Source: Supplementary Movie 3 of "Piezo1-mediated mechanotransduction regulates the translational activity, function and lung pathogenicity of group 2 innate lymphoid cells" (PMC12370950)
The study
The authors ask whether ILC2s, immune cells resident in the lung, sense mechanical force through Piezo1, and what this does to their function. Cultured mouse lung ILC2s are tested with Yoda1, a chemical agonist of Piezo1.

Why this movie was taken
It belongs to a Yoda1 dose series (0, 1, 5 and 25 µM); this is the 0 µM condition, as labelled in the frame. Cells are loaded with the calcium dye CAL-520 AM, which fluoresces more when intracellular calcium rises, and sit in a poly-L-lysine-coated chamber under a confocal microscope. Intensity is shown in false colour, from purple (0) to red (4095). Single panel; scale bar 100 µm. The methods give about 1 frame per second; the file has 121 frames and no clock is seen in the first and last frames. Whether and when vehicle was added is not stated.

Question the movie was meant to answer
How does the calcium signal in ILC2s behave over time at 0 µM Yoda1?

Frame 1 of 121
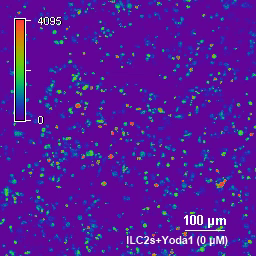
These are group 2 innate lymphoid cells from mouse lung, small round lymphocytes held on poly-L-lysine. In other cells, Piezo1 is a trimeric plasma-membrane channel that opens when membrane tension rises and lets calcium run down its steep gradient into the cytosol, where resting calcium is kept near 100 nM by pumps that export it or return it to the ER. Yoda1 favours the open state without applied force. Here there is none, so this population shows what the cells' own calcium handling, plus any tension from settling and sticking to the coated surface, does to CAL-520 over about two minutes. It is the baseline for the dosed cells.

At the start, most ILC2s sit in the lower part of the CAL-520 range, as expected for cells whose calcium entry and removal balance. The population is uneven: scattered single cells and one small clump are near the top of the scale. Those could be spontaneously active, or damaged cells with leaky membranes that cannot hold calcium down; but CAL-520 is a single-wavelength dye, so greater dye loading, cell thickness or focus could give the same difference. One frame cannot separate these. Change within each cell over time will be the informative measure.

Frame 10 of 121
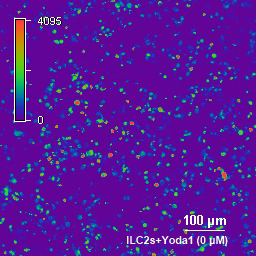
The ILC2s hold their calcium steady through these first seconds. Most cells keep the same low CAL-520 level, and most of the bright ones stay bright, so the unevenness is a persistent difference between cells, not a set of brief spikes. This makes dye loading, or a lasting calcium leak in damaged cells, more likely than short spontaneous transients.

Just before this frame, within about one second, the bright clump turns and shifts by roughly 20 µm, and about a quarter of the cells, bright ones more often than dim ones, jump by 5 µm or more, mostly the same way. Lymphocytes crawl only micrometres per minute, so the fluid pushed them. This is probably the addition of vehicle: in the companion Yoda1 movies the cells are jolted at the same time, just before their calcium starts to rise. I earlier described the cells as held on poly-L-lysine, but some are only loosely attached. Flow could itself pull on membranes and open Piezo1, yet no population-wide calcium rise is visible so far. The next seconds will test for a delayed response.

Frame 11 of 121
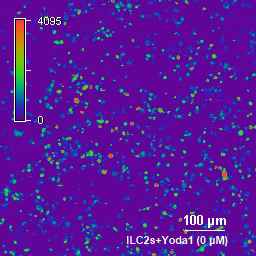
The ILC2 population still holds its calcium at the baseline level while the push continues for a further second. Most cells keep both their place and their low CAL-520 signal. About one cell in five shifts by 5 µm or more, nearly as many as in the second before, mostly in the same direction; a few go roughly 15–20 µm, while the bright clump turns slightly further but travels much less than before. Crawling cannot explain this speed, so the added fluid is probably still moving over the cells.

A few of the brighter cells read higher and others lower than a second ago. With no shared direction, this is not a coordinated calcium response; cells tilting or lifting through the confocal section could account for it. If flow is tugging on these membranes, any Piezo1 opening has not produced a widespread calcium rise within this second. That does not exclude small or slower influx, or show that Piezo1 is silent.

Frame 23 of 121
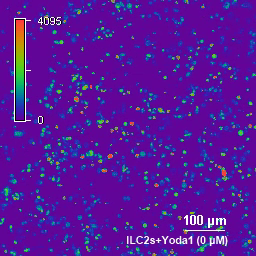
The ILC2s still keep their calcium near baseline about 13 seconds after the displacement: most cells hold the same low CAL-520 level, the mean signal stays within about 3% of its starting value, and no rise spreads through the population. In other cells, Piezo1 opens within milliseconds of a membrane pull, and the resulting calcium rise shows within seconds; in the companion movie with 5 µM Yoda1, the mean has already more than doubled by this frame. The push alone therefore probably caused no widespread influx, although a small or brief rise could be missed.

A few cells do change. A rounded cell below and left of the centre climbs from mid-scale to near the top, and the bright clump in the lower right regains the bright area it lost while turning, while some other bright cells dim. The large bright cell left of centre keeps a core at the top of the scale throughout. These loosely attached cells now shift only a few micrometres, so the fluid is settling. Local calcium entry is possible, but the mixed directions, and the changes appearing largely in cells that moved, also fit a change in how they sit in the confocal section. The clump's core is near the top of the scale, so any further rise there would be hard to read.

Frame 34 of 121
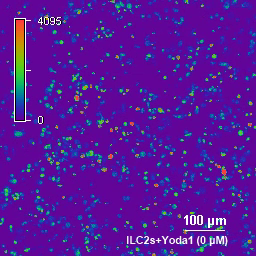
The ILC2 population still holds its calcium at baseline about 24 seconds after the displacement. Most cells keep the same place and the same low CAL-520 level, so a delayed, population-wide response to the push now looks less likely. Entry and removal of calcium appear to stay balanced without Yoda1, although a one-wavelength dye cannot show how much calcium is being cycled.

A few brighter cells drift independently over several seconds. One near the centre dips and then climbs close to the top of the scale, while the rounded cell below it, the one that climbed earlier, falls back from near the top to mid-scale. The large bright cell left of centre stays high and shifts only a few micrometres. These could be local calcium changes, with pumps clearing a brief entry in the rounded cell, and entry or leak sustaining the signal in others, but slow tilting or settling of loosely attached cells would look similar; the rounded cell also changes outline as it fades. Their lack of synchrony argues against a shared trigger.

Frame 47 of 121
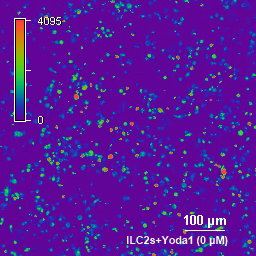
The ILC2s still keep calcium near baseline about 37 seconds after the displacement. Most cells hold their place and their low CAL-520 level, and no rise passes from cell to cell. The brightest single cells have mostly stayed near the top of the scale, so whatever sets them apart lasts tens of seconds. That fits heavy dye loading or a lasting leak better than brief spikes, although in T cells calcium oscillations can take a minute or more per cycle, so slow activity is not excluded.

The bright clump changes gradually in opposite directions: its upper-left arm dims while its lower end brightens, and the core stays near the top of the scale. Calcium could be falling in some members and rising in others, but slow turning of the clump through the confocal section is probably simpler. This weakens the case for local calcium entry behind its earlier brightening. Elsewhere, only a few scattered cells drift up or down, without synchrony.

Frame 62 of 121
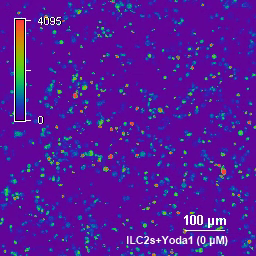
The ILC2s keep calcium at baseline through about 52 seconds after the displacement: most cells hold their low CAL-520 level, and no shared rise appears. The large bright cell left of centre stays near the top of the scale and creeps only a few micrometres, so its high signal has now lasted well beyond a brief spike. A sustained leak or heavy dye loading remains likely.

Scattered cells still drift in opposite directions. One just left of the field's centre and another in the upper right climb toward the top of the scale, while a few small bright cells fade. In the bright clump, the earlier trend reverses: part of its upper-left arm brightens again as the lower end dims, with the core still high. Slow rocking through the confocal section could produce this exchange, though out-of-phase calcium changes in separate members remain possible. Without Yoda1, any real calcium activity here appears sparse and uncoordinated.

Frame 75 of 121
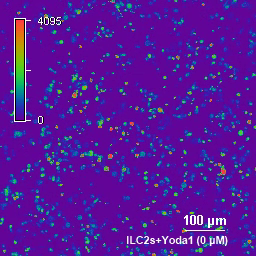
The ILC2s still hold calcium at baseline about 65 seconds after the displacement. Most keep both their place and their low CAL-520 level, and no shared rise appears, so more than a minute without Yoda1 has brought no delayed population response.

The few changes are local and mixed. The cell in the upper right that had climbed slips back below the top of the scale, and a rounded bright cell below and left of the centre falls to about mid-scale within a few seconds, then stays lower. A small cell right of the centre brightens instead. Pumps clearing calcium after a brief entry could explain the falls, but these cells could also have settled slightly out of the confocal section.

The two bright cells just left of the centre and the clump's core stay high. Such cells have either a lasting leak or heavy dye loading, and the signal still cannot tell which.

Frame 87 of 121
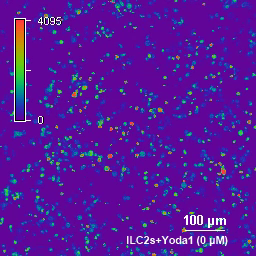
The ILC2s still keep calcium at baseline about 77 seconds after the displacement. Most cells hold their place and their low CAL-520 level, and no shared rise or general fade appears: the mean signal is still within about 3% of its start, so strong dye loss is unlikely to be hiding a large population response.

The clump keeps nearly the same outline and a core near the top of the scale, and the two bright cells just left of the centre stay high. The rounded cell below them that fell earlier remains mostly near mid-scale, without a clear return to its former level. A few small cells fade, including one above and left of the centre, but their neighbours do not follow.

Scattered brightness changes and small shifts of loosely attached cells continue at much the same pace as before. Movement through the confocal section therefore remains a sufficient explanation for many of the fluctuations, though sparse calcium activity of single cells would look similar.

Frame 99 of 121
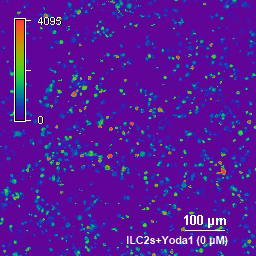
The ILC2s still hold calcium at baseline about 89 seconds after the displacement. Most cells keep their place and their low CAL-520 level, and no shared rise appears, so resting calcium entry and removal stay balanced without Yoda1.

The clearest local change is in the lower right, where a dim, elongated cell or tight pair a few cell widths beyond the bright clump brightens steadily over about ten seconds, by roughly 40%. It stays in place and its neighbours keep their level, so a real calcium rise, by entry or store release, is a better candidate here than in the drifting cells, though settling further into the confocal section could still do it. A small side arm of the clump also brightens, which fits further turning.

The large bright cell left of centre, the two just left of the centre and the clump's core all remain near the top of the scale. Their persistence still fits a lasting leak or heavy dye loading. The rounded cell that fell earlier slips slightly further. Such isolated, opposite changes do not suggest a shared trigger.

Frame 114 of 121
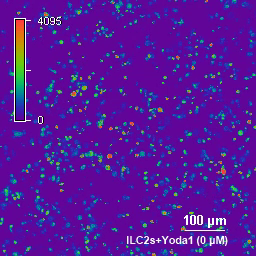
The ILC2s still hold calcium at baseline about 104 seconds after the displacement. Most keep their place and their low CAL-520 level, so with the recording nearly over, resting entry and removal have stayed balanced without Yoda1 and no late population response has emerged.

Some loosely attached cells are still being carried. At the left, beyond the large bright cell, a mid-scale cell separates from a dim neighbour and glides away by roughly 20 µm in about 12 seconds, in much the same direction as the earlier push. That is too fast for crawling, so slow fluid drift probably moves it, and its brightening on the way could be movement through the confocal section. A small bright cell above the centre, also drifting, dips to mid-scale in the last few seconds.

Two cells brighten without displacement. The elongated cell beyond the clump reaches about twice its earlier level, then begins to slip back, and one in the lower left climbs to nearly twice its former signal. These are the best candidates for local calcium entry or release, but their neighbours do not follow. The persistently bright cells and the clump's core stay high, consistent with a lasting leak or heavy dye loading.

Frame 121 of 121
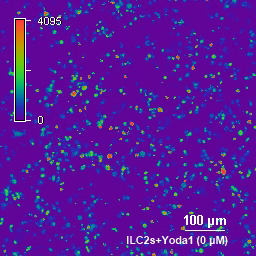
The ILC2s end the recording with calcium still at baseline, about 111 seconds after the displacement. Most keep the same low CAL-520 level, the mean signal is within a few percent of its start, and no shared rise appears.

The small cell above the centre that dipped just before recovers to near the top of the scale over about three to four seconds and stays there to the end. This restores the level it had about ten seconds ago, and the cell has been drifting all along, so tilting through the confocal section explains it at least as well as a new calcium rise. The lower-left cell that brightened in place rises a little further, while the elongated cell beyond the clump keeps fading, as pumps clearing a brief calcium rise could produce. A bright cell in the lower left dims meanwhile, and most neighbours stay unchanged.

Without Yoda1, then, resting entry and removal stay balanced at the population level, with only scattered, unsynchronised changes. This baseline alone cannot show whether Piezo1 is closed, or merely too little active to outpace the pumps.

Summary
ILC2s keep resting cytosolic calcium low by balancing slow entry and leak against pumps that export calcium or return it to the ER. In other cells, Piezo1 opens under membrane tension and adds calcium influx; Yoda1 sensitises it and favours the open state (PMC4456433). Here, without Yoda1, most ILC2s kept a low CAL-520 signal throughout roughly two minutes.

At about 8–11 s, the bright clump and about a quarter of the cells shifted, some by about 20 µm, too fast for crawling, so fluid pushed them. The Yoda1 movies show the same jolt at about 10–12 s, just before their calcium rises, so this was probably the addition of vehicle. No shared calcium rise followed, at once or in the remaining 111 s. Scattered cells brightened or dimmed without synchrony, many while moving or turning, and some kept drifting to the end, so changing position in the confocal section probably explains part of this. Two cells, one beyond the clump and one in the lower left, roughly doubled their signal in place after about 90–100 s. Some cells and the clump's core stayed near the top of the scale, consistent with heavy dye loading or a lasting leak.

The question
At 0 µM Yoda1, the ILC2 population's calcium signal stays at baseline, with sparse, unsynchronised changes in single cells. The movie answers this clearly at the population level: after the push the mean signal stays within about 3% of its start, with no fade, and only about 1% of initially dim cell positions double by 62 s. In the dosed movies about 55–75% do, and the mean peaks at about 2 times (1 µM), 3.5 times (5 µM) and 2.7 times (25 µM) its start. These values are read back from the false colour, which is capped at the top, so they are approximate. Because the jolt comes with vehicle here and with drug there, the calcium rise is due to Yoda1 rather than to adding fluid. The movie answers only partly for single cells, because CAL-520 reads at one wavelength and some cells move. It cannot show whether Piezo1 is closed or merely too little active to outpace the pumps.

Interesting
First, a minority of cells stays near the top of the scale throughout. They could be damaged and leaky, truly high in calcium, or heavily loaded with dye. The persistence is clear; the cause is not. A ratiometric dye with a viability stain, followed by ionomycin and then EGTA, would help separate these.

Second, the fluid push brought no shared calcium rise. It may have fallen below Piezo1's threshold, or caused influx too small or local to see. I am confident no large response occurred, but the force is unknown and was probably not identical between movies: almost the whole field shifted at 25 µM. Calibrated flow on wild-type and Piezo1-deficient ILC2s, then Yoda1 as a positive control, would test this.

Third, bright cells were displaced more often than dim ones: about 40% against 22% moved 5 µm or more in the second of strongest motion, and the 5 µM movie shows the same bias. Poor adhesion may accompany damage or altered calcium, but bright cells may also simply be larger or rounder, so confidence in the cause is low. Gentle flow with viability and membrane stains would show whether attachment and calcium are linked.

